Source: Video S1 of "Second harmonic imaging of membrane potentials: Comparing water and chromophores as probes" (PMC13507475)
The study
The authors compare two ways of imaging electrical potential at freestanding artificial lipid bilayers (no cells) by second harmonic (SH) microscopy: label-free, using interfacial water, or with the voltage-sensitive membrane dye FM4-64.

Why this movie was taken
It compares the two probes on the same type of asymmetric membrane, with a top leaflet of 70:30 DPhPC:DPhPA (charged) and a bottom leaflet of DPhPC (neutral), in 165 µM KCl on both sides and with no applied voltage. Left panel: water only. Right panel: 10 µM FM4-64 added to the top solution, so that the dye inserts in the top leaflet. Colour gives SH intensity in counts, from black (low) through red and yellow to white (high). The colour ranges differ: 550 to 800 on the left, 550 to 3500 on the right. Each image is a 1 s acquisition; the paper analyses 40 frames. The file has more frames than this, some of them repeats, and no printed clock. Scale bars 10 µm.

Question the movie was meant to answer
How does the SH signal vary across the membrane and over time with each probe?

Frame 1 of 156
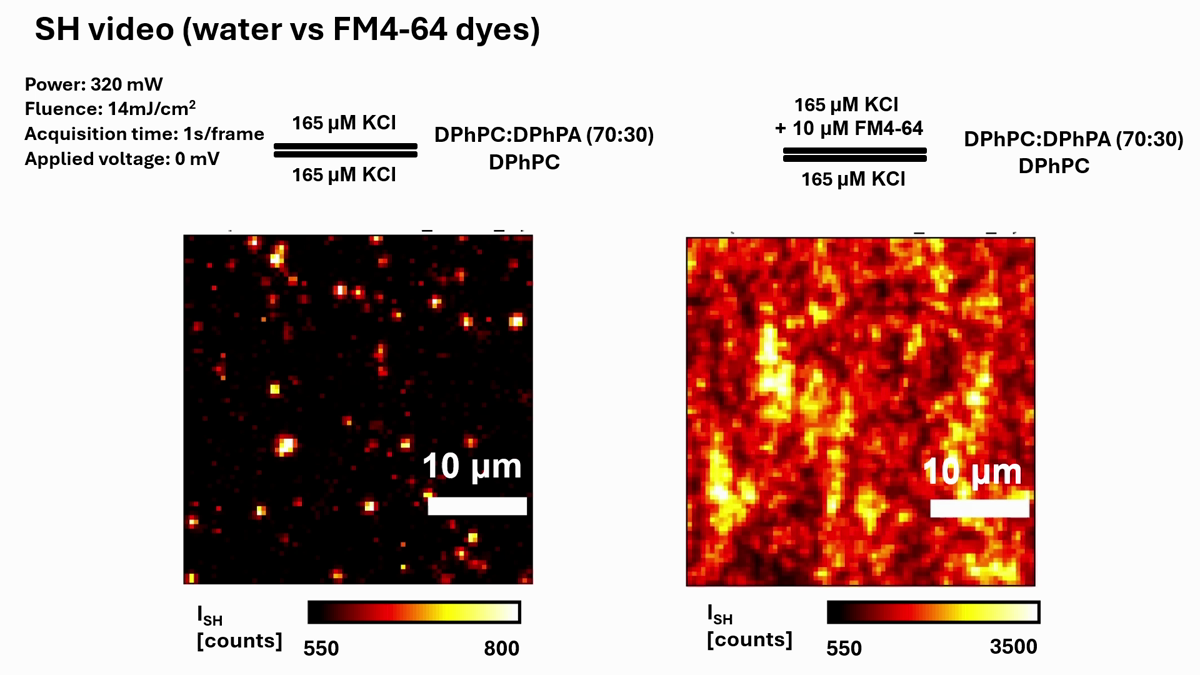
The system is a freestanding lipid bilayer without cells or proteins, its upper leaflet carrying anionic DPhPA and its lower leaflet only zwitterionic DPhPC. No voltage is applied, but the charge asymmetry should still leave different surface potentials on the two faces, poorly screened in 165 µM KCl. Second harmonic light needs broken symmetry: matching leaflets would largely cancel, whereas here the charged headgroups orient nearby water more strongly than the neutral ones do. FM4-64, a cationic amphiphile, inserts into the upper leaflet with its chromophores aligned, so its signal depends on dye density and orientation as well as field.

At the start, the water-only membrane gives little signal above the display floor except in scattered spots, mostly about a micrometre or less across, where interfacial water is probably more ordered, perhaps over locally concentrated, ionized DPhPA. The dyed membrane emits nearly everywhere, with irregular patches several micrometres long; even its moderate regions exceed the top of the water scale. These patches could reflect uneven dye insertion, dye alignment or local potential, and one image cannot separate them. Diphytanoyl lipids are known to stay fluid at room temperature, so gel domains are unlikely. Later frames will test whether either pattern persists.

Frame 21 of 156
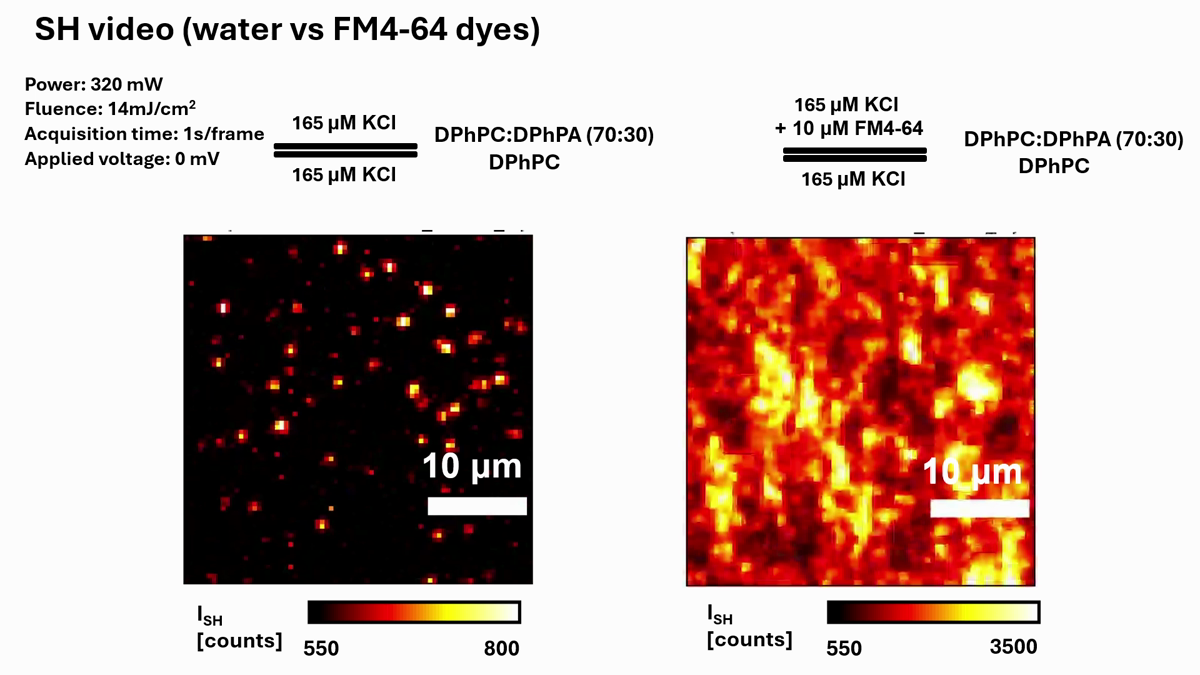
The water-only membrane keeps replacing its bright spots instead of holding them in place. Over about seven new acquisitions the strongest early spots go and others appear elsewhere, with a varying number of bright sites but no sustained rise. If the spots are ordered water, it forms only briefly, which argues against long-lived DPhPA clusters; in a related charged membrane, divalent ions induced ordered-water domains lasting under 500 ms (PMC9814626). No divalent ions were added here, though, and scattered single detection events could look the same, because most spots are barely wider than the microscope should resolve.

The dyed membrane behaves differently: several broad FM4-64-rich or better-aligned regions stay roughly in place while their edges and brightness fluctuate, and a compact patch on one side is stronger now. In freestanding DPhPC, a free lipid dye diffuses at about 11 µm² per second (PMC12750401), enough to spread several micrometres in a second. The persistence therefore suggests slowly exchanging dye aggregates or a lasting difference in alignment, unless uneven illumination fixes the pattern. The two probes are thus not reporting the same fluctuations on the same timescale.

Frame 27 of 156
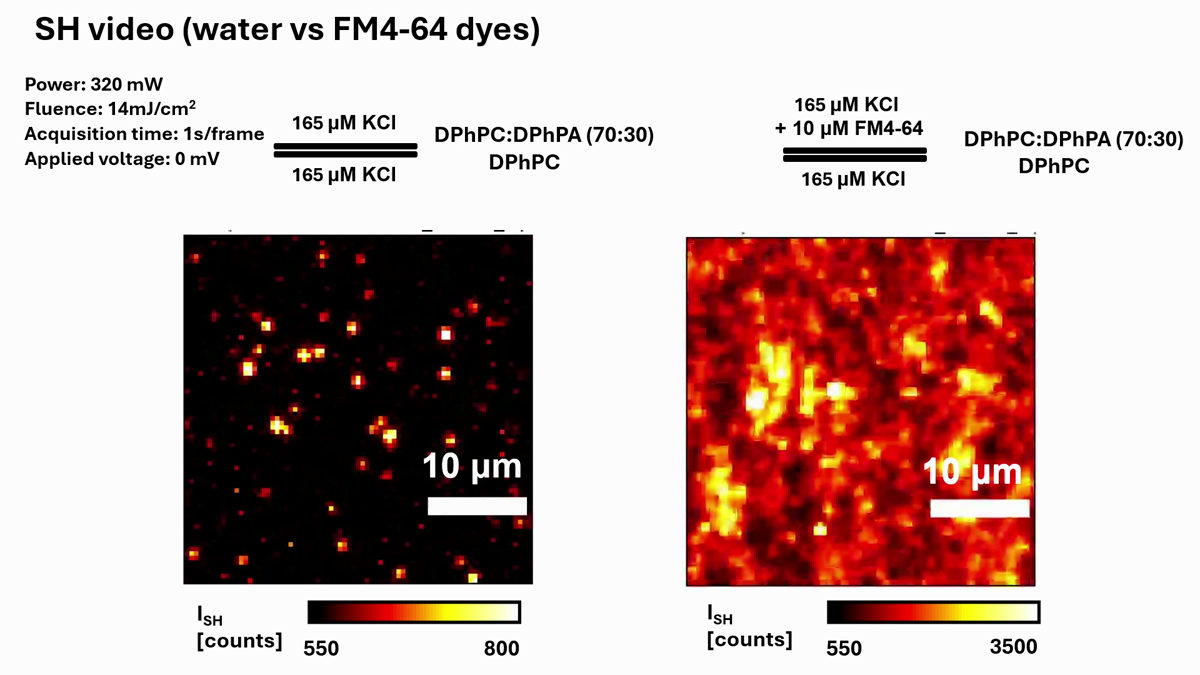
The dyed membrane loses signal over most of its area, with the field average falling by about 12% in two acquisitions, while its bright neighbourhoods stay where they were. The compact side patch weakens, and the large bright region at the lower corner drops by about a quarter but remains brighter than its surroundings. The broad patch left of centre dims and then recovers, with very bright compact spots in and beside it.

Two things therefore seem to overlap: a shared dimming and local changes of opposite sign. Fixed uneven illumination could explain why the same places stay bright but not these changes in time. The shared loss could come from dye leaving the leaflet, flipping or bleaching, from a membrane-wide shift in alignment or potential, or from focus or laser output. The local changes could be dye clustering or realigning, but micrometre-scale fluctuation or detection noise could produce much of them.

The water-only membrane again replaces its strongest sites without a clear overall trend. Ordered water, if that is their source, therefore rarely survives from one acquisition to the next, whereas some FM4-64 patches persist through several.

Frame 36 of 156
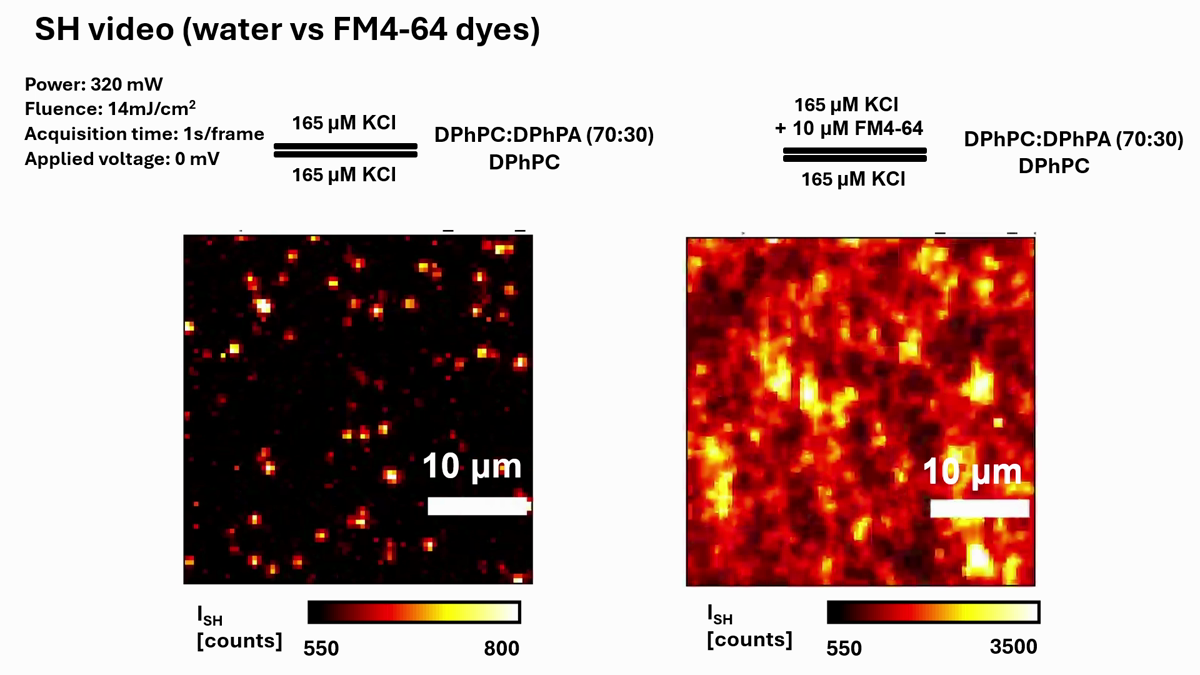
The dyed membrane brightens briefly and then dims again, so its average signal is now slightly below that of the previous note. Over three new acquisitions, local changes ride on this: the weakened lower-corner region returns as a broad patch, then contracts to a compact bright spot a little under 2 µm wide. The side patch brightens strongly and partly fades, while the broad patch left of centre spreads toward the middle and then shrinks.

The local rebounds argue against bleaching alone as the cause of the changes, but the overall loss has not yet been recovered, so gradual dye loss, bleaching, defocus or falling laser output remain open for the average. The same neighbourhoods keep brightening although their shapes change, which suggests lasting sites under second-to-second fluctuation. Those sites may bind or align FM4-64 better, or uneven illumination may favour them.

The water-only membrane again replaces most of its bright sites, with no comparable regions that fade and return. If these spots are ordered water, its local ordering leaves little memory between acquisitions.

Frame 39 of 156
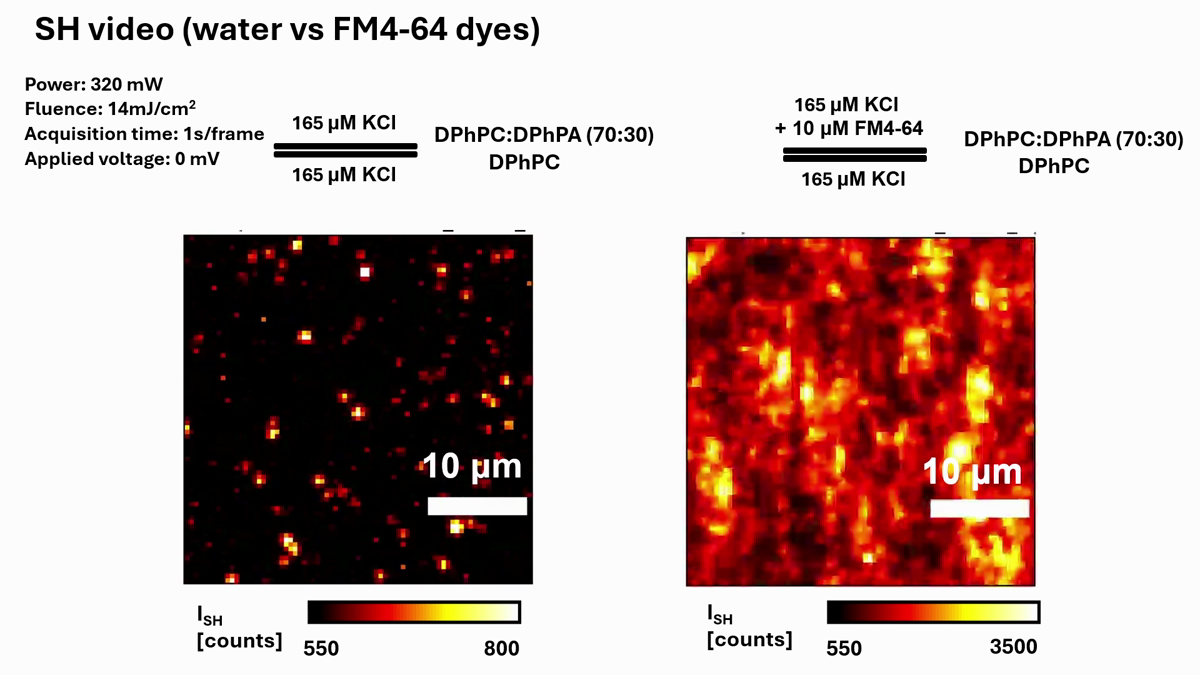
The FM4-64 membrane keeps its larger pattern while its average signal slips again, now about 17% below its level at the second note. Over a single new acquisition, the compact lower-corner spot gives way to a wider, mottled patch, the region left of centre dims and fragments, and an area between the side patch and the lower corner strengthens. The side, left-edge and upper patches stay recognisable.

Dye moving a few micrometres in about a second could produce the widening, as free diffusion in a fluid leaflet typically allows, but free diffusion should also blur the neighbours that persist. Lasting sites that favour dye binding or alignment, or brighter illumination there, fit the persistence better; the rearrangement within them need not be dye movement, since local fluctuation or detection noise would also remake the fine texture. Coherent SH intensity rises roughly with the square of the aligned dye density, so a density increase of only about 40% could double the signal, and a change of about 10% could account for the overall decline.

The water-only membrane again replaces most of its bright sites, giving no sign of slower, shared organisation.

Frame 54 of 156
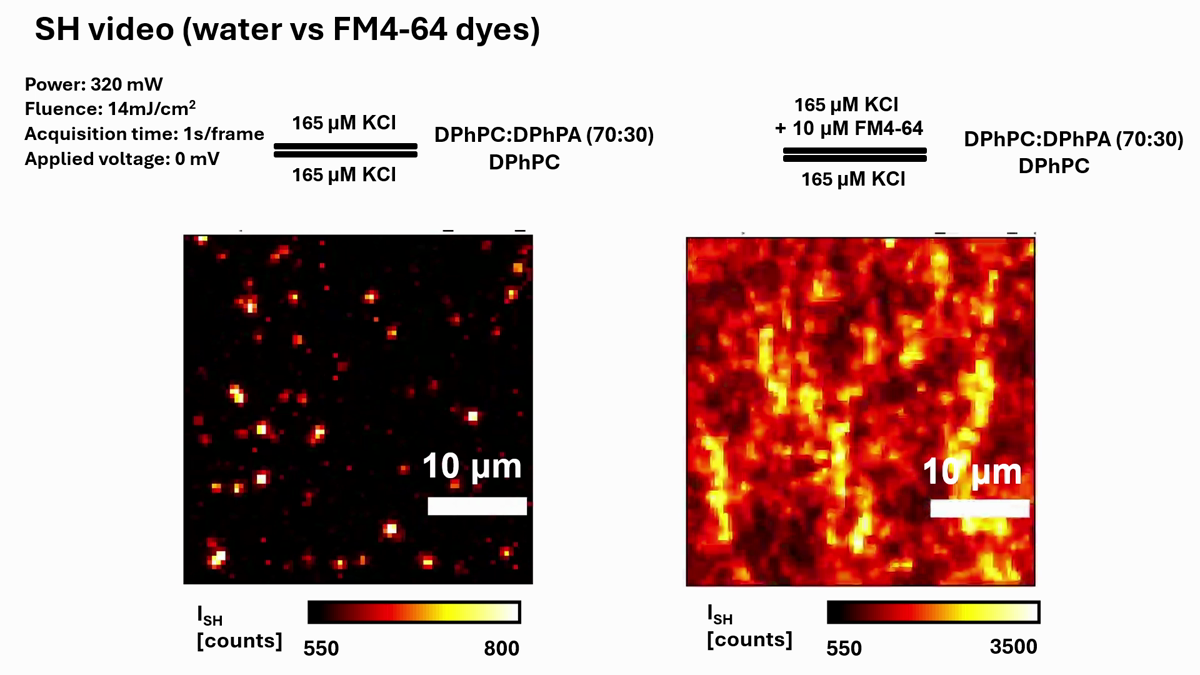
The FM4-64 membrane passes through its dimmest seconds so far and begins to recover, while its favoured sites remain. Its average signal reaches about 19% below the level near the start, hovers there for roughly three acquisitions, then regains nearly half of that loss. A rise without added dye argues against bleaching or steady dye loss as the sole cause; alignment, rebinding from the bath, potential, focus or laser output could all reverse.

Locally, the left-edge patch narrows into a strip, flares to the top of its scale for one acquisition across about 2.6 µm, then becomes a strip again. The region left of centre extends toward the lower middle as a chain, the side patch weakens, recovers and lengthens, and the lower corner brightens and weakens again. The flare was local, so a transient cluster of aligned dye is plausible. The streaks run in one direction, but that elongation was already present in the first acquisition, so it belongs to the underlying pattern rather than to a new organisation. Slow lipid flow, membrane curvature or structured illumination could set it.

The water-only membrane still replaces its bright sites between acquisitions, without forming comparable streaks.

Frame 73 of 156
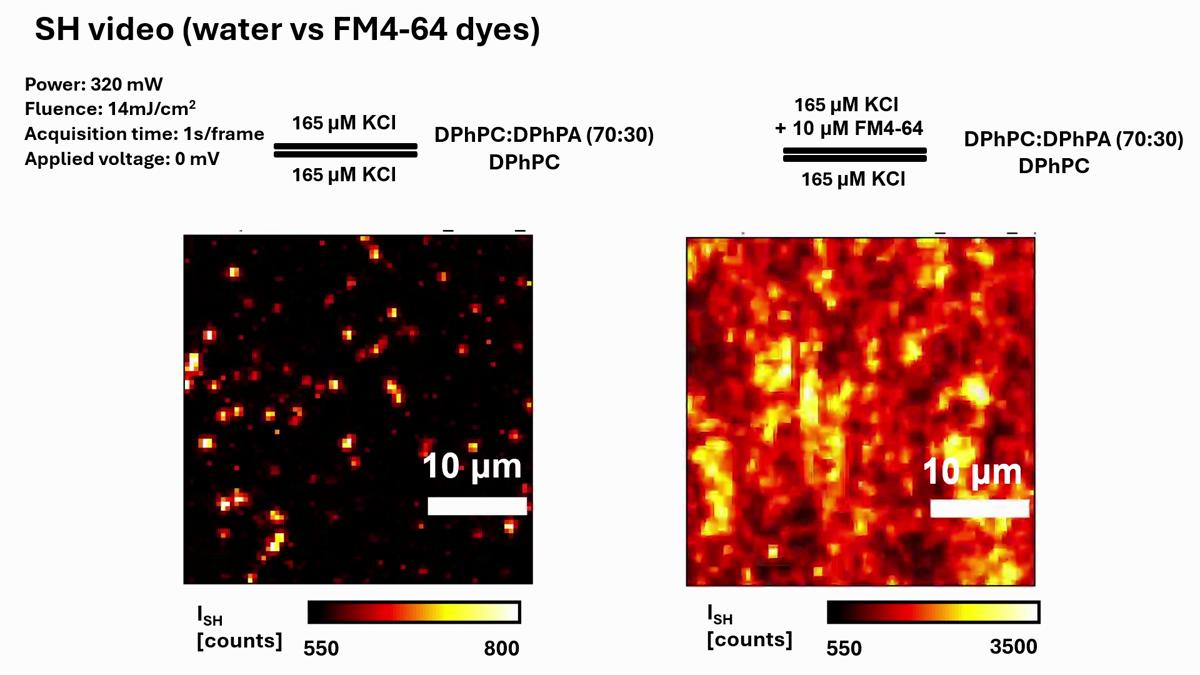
The FM4-64 membrane recovers most of its lost signal, rising by roughly 8% to a peak in the middle of this interval and then holding most of the gain, while its main dye-rich or better-aligned neighbourhoods persist. The earlier dimming was therefore largely reversible, which weighs against bleaching.

The lower-middle chain breaks up, partly re-forms, then gives way to a shorter strip through the centre. The left-edge region dims briefly, recovers and stays strong, and the side region contracts into a compact patch above more diffuse signal. Over the many seconds now covered, free dye should typically mix across much of this field. What lasts is thus probably the site rather than a fixed group of molecules, perhaps where curvature, lipid charge or uneven illumination favours SH signal. Midway, two very bright spots about a micrometre wide appear and soon vanish; they could be dye aggregates briefly touching the membrane, or bright detection events.

The water-only membrane continues to replace its bright sites, with no comparable lasting neighbourhoods.

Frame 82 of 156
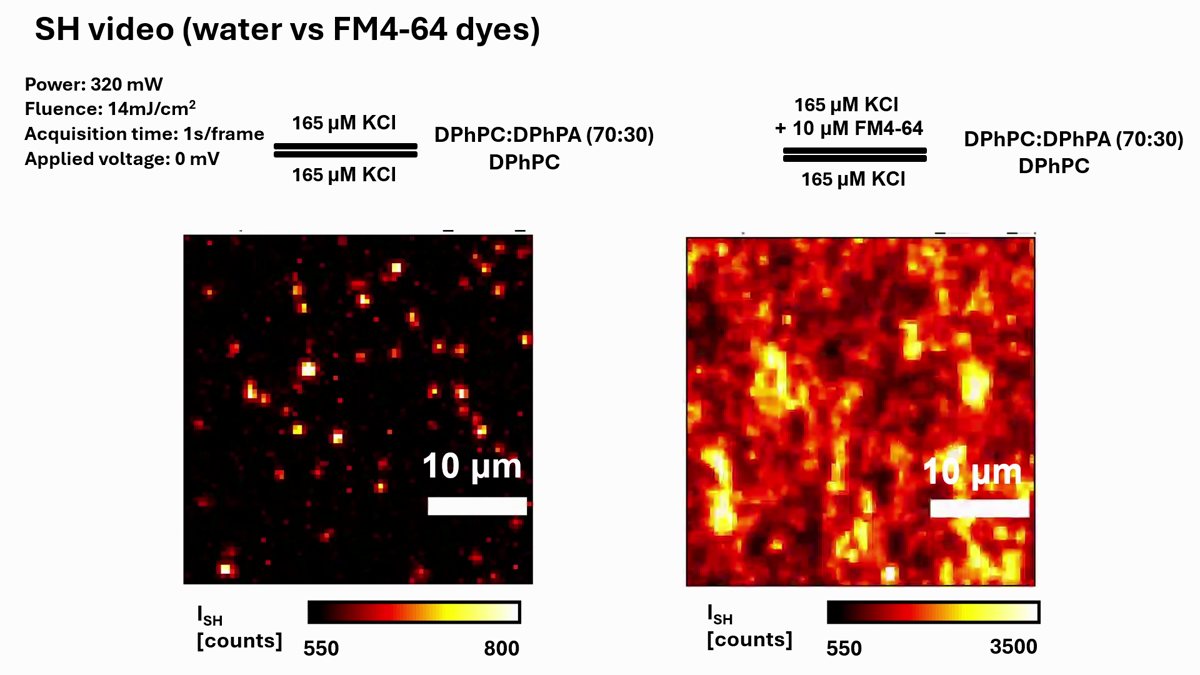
The FM4-64 membrane rebuilds its pattern at familiar sites while its average signal slips by about 4%. Over about three new acquisitions, the central strip dissolves and the patch left of centre breaks up, then returns as a broad bright region. The left-edge strip shrinks, dims and recovers, while the side patch stretches toward the lower corner and then draws back into a compact patch. A site strengthens in the lower middle.

Because neighbours rise and fall out of step, a uniform change in membrane potential or laser power cannot explain these local changes. Free dye could probably redistribute across such patches within a second or so, so molecules may exchange while the favoured site lasts; equally, local fluctuation or detection noise may remake each patch around a constant average. Local curvature, composition or uneven illumination could provide the memory.

The water-only membrane again replaces its bright sites and shows no similar patches. That does not tell us whether the dye map follows potential, because these are separate membranes and any weaker, smoother water signal lies below the display floor.

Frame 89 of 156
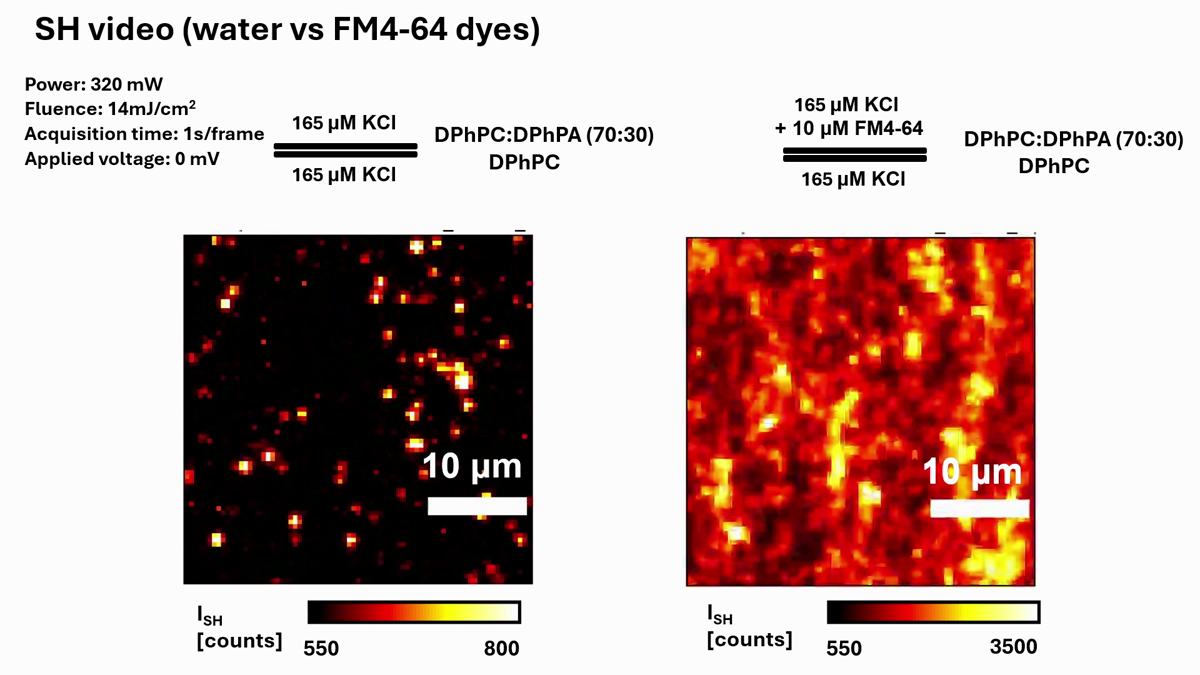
The water-only membrane for once groups its signal. Over about three new acquisitions it replaces its bright sites as before, but in the latest one many crowd into one side, several joining into an arc about 6 µm long, while the centre and much of the opposite side go quiet. This linked patch is nearly twice as large as any seen so far, so independent noise spikes are an unlikely source. Water may have ordered together over a larger area, perhaps where DPhPA charge or ion binding briefly shifted. A lipid particle moving across the membrane during the one-second exposure could also draw such a curve. Whether this group lasts is unknown.

The FM4-64 membrane, in about two new acquisitions, loses its patch left of centre and weakens its compact side patch, while the central strip re-forms and the lower corner strengthens. A broken streak now runs down the side toward that corner. Streaks recurring along one direction suggest a lasting bias, probably illumination, curvature or slow lipid flow, rather than clusters placed at random.

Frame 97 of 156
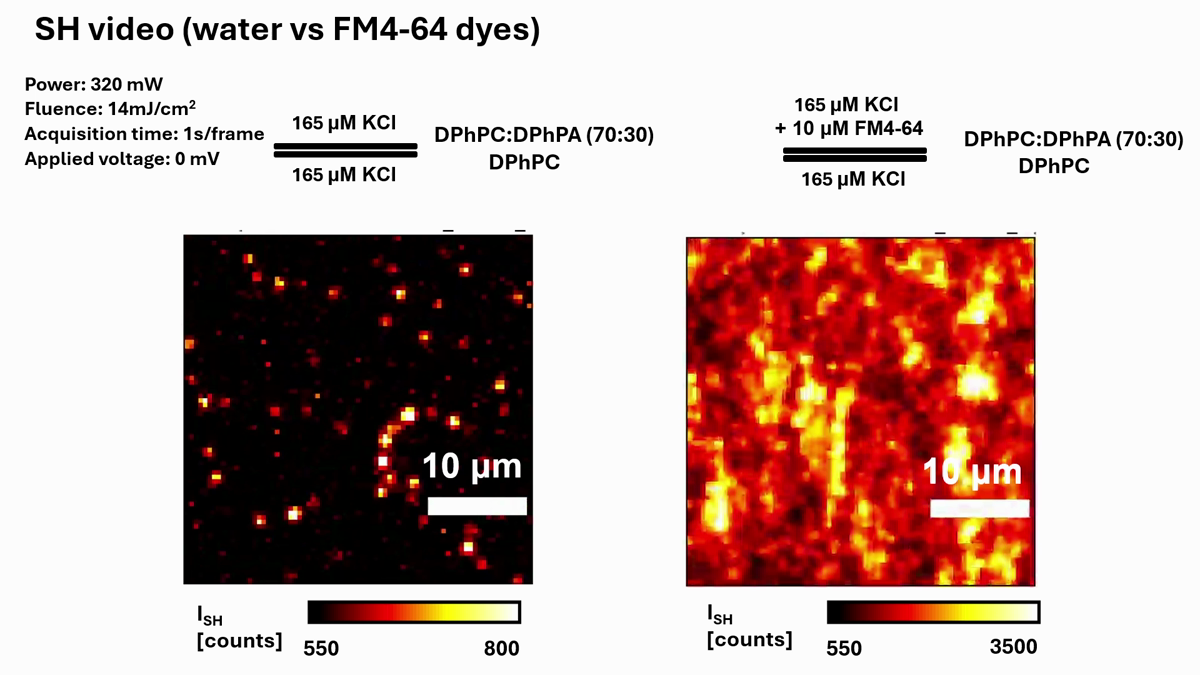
The water-only membrane loses the arc noted earlier by its next acquisition, then in the latest one produces another, a curved chain of spots roughly 8 µm long and several micrometres away. Like the first, it links a much larger area than any ordinary grouping so far, so chance alone is an unlikely explanation for both. Water may be ordering along the edge of a transient lipid domain, or a lipid particle may be moving along the membrane and drawing a curve within one exposure; a lasting charged region would probably have held its place.

The FM4-64 membrane brightens by about 8% over about three new acquisitions and rebuilds its patch left of centre, which nearly joins the central strip. The side patch merges with signal below it into a long streak, then separates again as a bright compact spot, while the lower corner weakens and the left-edge strip persists. The sites thus outlast the changes within them. A spot about 2 µm wide near the left edge, in a normally dim area, reaches the top of the scale for one acquisition and vanishes without a visible halo, which again suggests a dye aggregate or small vesicle touching briefly, although released dye could dilute within a second.

